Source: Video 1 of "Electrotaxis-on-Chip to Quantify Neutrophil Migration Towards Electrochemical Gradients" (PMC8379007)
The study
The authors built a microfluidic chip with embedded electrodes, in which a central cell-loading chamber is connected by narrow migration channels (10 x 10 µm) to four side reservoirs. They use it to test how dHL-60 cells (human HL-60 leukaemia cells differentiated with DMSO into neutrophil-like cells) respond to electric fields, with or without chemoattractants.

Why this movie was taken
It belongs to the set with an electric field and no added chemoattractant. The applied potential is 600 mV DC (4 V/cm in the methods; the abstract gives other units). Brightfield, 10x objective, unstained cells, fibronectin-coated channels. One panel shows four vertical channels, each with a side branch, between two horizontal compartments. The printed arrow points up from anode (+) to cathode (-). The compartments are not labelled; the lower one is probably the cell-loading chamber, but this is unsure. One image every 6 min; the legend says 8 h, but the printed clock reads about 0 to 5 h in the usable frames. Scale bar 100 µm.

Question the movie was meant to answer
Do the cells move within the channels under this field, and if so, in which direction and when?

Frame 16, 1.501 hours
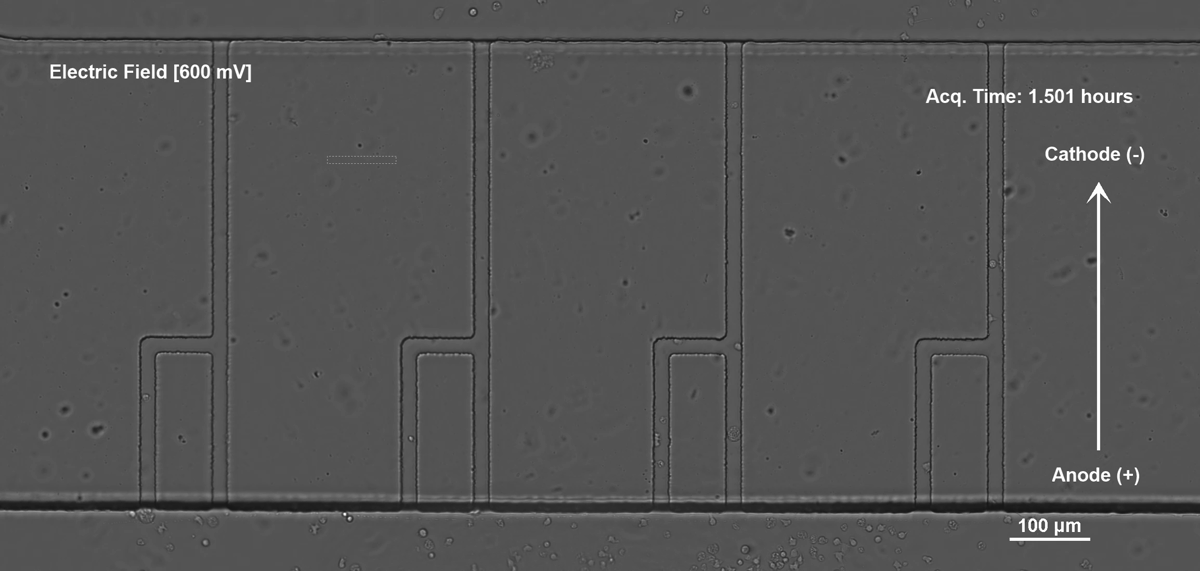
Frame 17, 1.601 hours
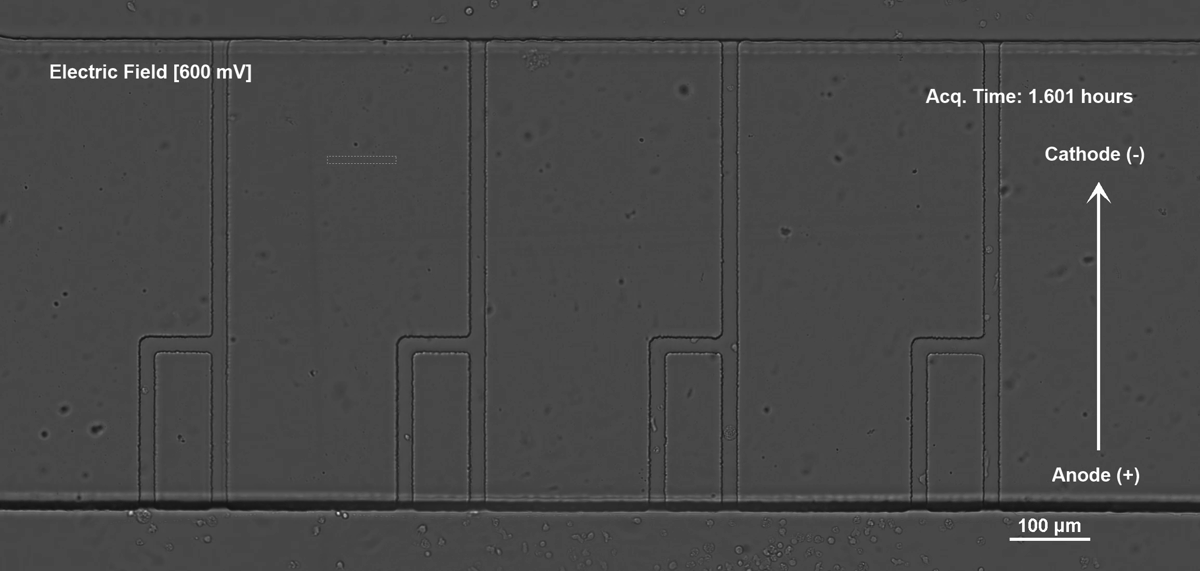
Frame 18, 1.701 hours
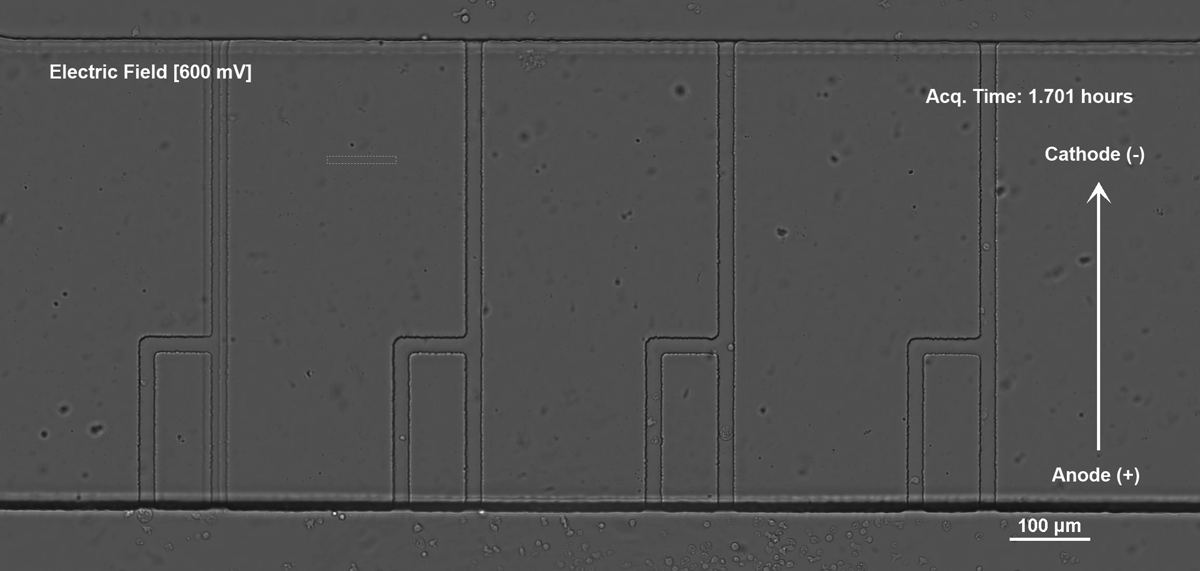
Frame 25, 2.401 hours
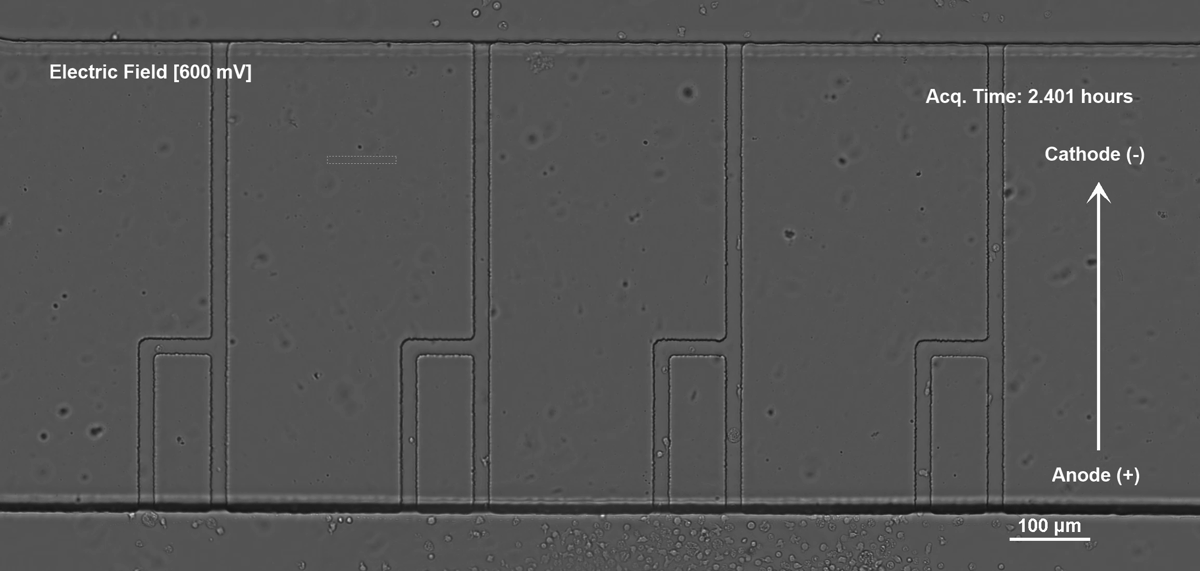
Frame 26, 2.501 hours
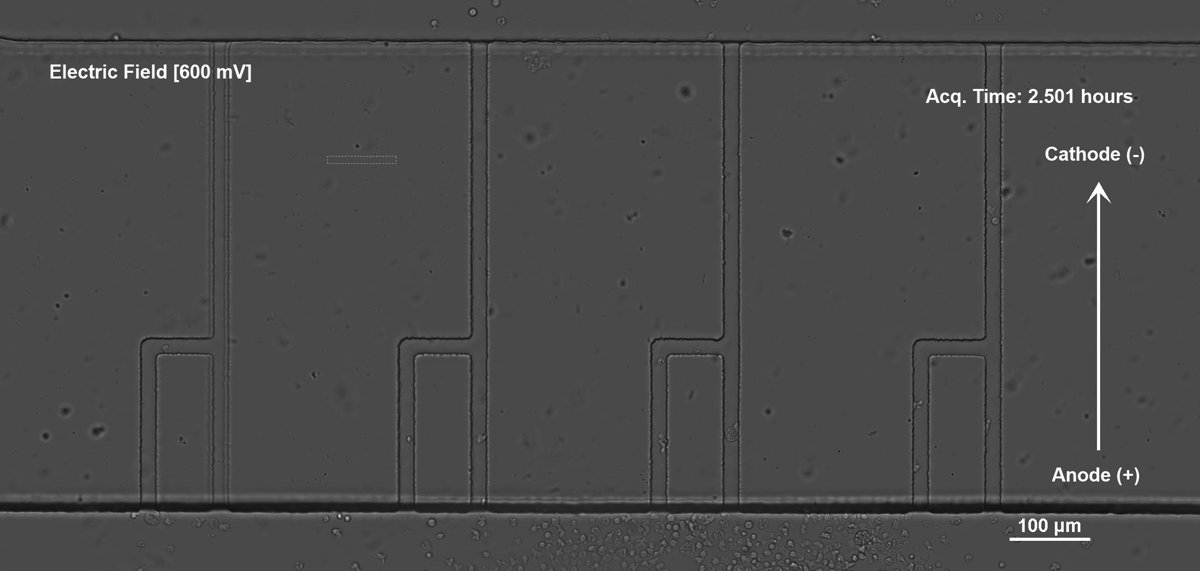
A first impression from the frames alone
The anode-side mouth may act as a reflecting gate: crawlers stall just inside it and turn back instead of leaving. Seen: the side-branch cell returns anode-ward at about 1.5 h, then stays roughly 30-40 µm inside the mouth until about 2.5 h without a visible exit. In the main channel, an anode-ward cell stops at a similar distance at 2.7-3.0 h, then reverses and climbs cathode-ward past mid-channel by 3.5-3.8 h. The long anode-ward runner also nears the mouth at about 4.3 h; a lobed cell there then climbs cathode-ward, though its identity is uncertain. No unambiguous exit into the anode-side compartment was seen. Inference: if cells enter easily but rarely leave, the mouth is a ratchet that fills the channels cathode-ward without any electric sensing. Possible causes are the change in channel geometry, loss of wall contact, signals from crowded cells outside, or a local field change at the mouth. Three or so cells in one unit is a small sample.

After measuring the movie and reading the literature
Crawling cells turn back before the loading chamber
In one movie, all 5 neutrophil-like cells that could be followed crawling back toward the chamber they came from turned around in the last 60 micrometres of the channel, but one cell in a companion movie crawled straight out of an anode-side mouth into a reservoir, so the anode side alone is not a barrier and the cause is untested.

Neutrophil-like cells crawl both ways in narrow channels that join a lower, anode-side compartment to an upper, cathode-side reservoir. Figure 2D draws the side branch at the loading-chamber end, so the lower compartment is taken as the chamber the cells came from.

The test that would settle the claim, counting turns and exits with the field off and reversed and an empty chamber at about 1 min sampling, cannot be run on these movies. What follows is a small count without a known cause.

The reader's cells are real. In the right unit a branch cell stays about 26-44 µm inside the mouth from frame 17 to 26, and a main-channel cell stops at about 30 µm in frames 28-31 and climbs back. Similar turns occur in other units. In seven hand-seeded tracks from the sparse period, five cells entered the last 60 µm in 7 approaches, and 7 of 7 turned. That zone holds 15% of the anode-ward path but 7 of 10 turns. The nominal P of 1e-4 is optimistic, because the zone was picked after looking and the tracks were chosen by hand; the other 3 turns come from one cell.

Several findings go against a gate. Turns range from 9 to 53 µm, so there is no fixed line. Two further cells reached the mouth, went out of sight, and may have left. In Video 2 the one completed anode-ward approach ended outside the channel within one 6 min step. An anode-side channel end is therefore not enough to turn cells back, although the field in that movie is uncertain, since its printed label and caption disagree. In the main movie two crawlers left by the reservoir mouth, but another turned about 45 µm short of it.

What remains is a possible reluctance to re-enter the loading chamber: 0 exits in 7 approaches, against 3 in 4 at reservoir mouths. Crowding alone fits poorly, since the branch cell turned at frame 8 and stalled from 17 beside a clear mouth. Contact with an entering cell may matter in three cases.

A ratchet is not needed to fill the channels. Round, granular cells glide cathode-ward at about 1-3 µm/min, read by eye. Passive flow is an inference.

The parts of the paper that I read count cells and give speeds, not turning points; supplementary plots were not seen. Reversal in microchannels is known. This is most likely a new instance of it, in one movie.

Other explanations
1. Small, hand-picked sample plus a cathode-ward bias: about 30%. For: 5 approaching cells, 2 unresolved cells left out, a reservoir-side turn. Against: turns per anode-ward path are about 13 times denser near the mouth (7 per 235 µm against 3 per 1359 µm), though selection was not blind.
2. Geometry (height step, loss of wall contact) at any channel end: about 10%. Against: exits in 3 of 4 reservoir approaches. A step found only at the loading-chamber mouth stays possible.
3. Local field change at the anode-side end: about 5%. Against: 1 of 1 crossing in Video 2. Weak, because the field there is uncertain: the frames print 600 mV negative control, the caption says -200 mV, and the current cannot be checked.
4. Contact with an entering cell as the main cause: about 10%. For: the mouth was occupied at or near the turn in U4 main (29-31), U3 main (30-31) and U1 branch (73). Against: U4 branch frames 8 and 17-25.
The ratchet claim, that reflection fills the channels, is untested and not needed: round granular cells move cathode-ward on near-straight lines (about 3 µm/min in U3 main early, about 1 µm/min in U4 main, read by eye). Passive flow or electro-osmosis is an inference.

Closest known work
Nearest opened: PMC8653704 (review, passages). It describes neutrophil retrotaxis and four migration patterns in confining channels joined to a loading chamber, citing Hamza 2014 and Wang 2018 (arrest, oscillations and retrotaxis; originals not opened). Same: neutrophils reversing in microchannels. Differs: chemoattractant present, and reversal there is back from the target. Left as new: a count of turns just short of the loading-chamber mouth with no added chemoattractant, 5 cells in one movie.
PMC3112217 (passages): cells in channels either pass or repolarise at a taper, counted in a fixed interaction length. Same kind of count; differs: endothelial and epithelial cells, wide-to-narrow transition.
PMC8595366 (passages): HL-60 reversal in straight channels, easier in weakly polarised, slow cells. Same cell line; differs: optogenetic stimulus, serum gradient, no mouth effect in the passages read.
PMC5578429 (title and opening only): dispersal in self-generated gradients, a possible mechanism.
PMC11806051 (title and opening only): electric fields and cancer cells in microchannels.

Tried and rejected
Stage drift as the cause: frames were registered on the channel walls and the wall stays put. Dark wall hiding exits: rejected only in part; it can hide cells (U3 branch 32, U1 branch 76-79), though the Video 2 exit is visible. Videos 3 and 4: too dense or uneven for identity at 6 min. Main movie after about frame 48: too full near most mouths. Left unit: double-image registration artefact, used for viewing only. U3 branch left out of the count because crowded. One script failed on a syntax error and was rerun. Not done: blind or automatic tracking, a no-field comparison, any test of flow beyond reading slopes.

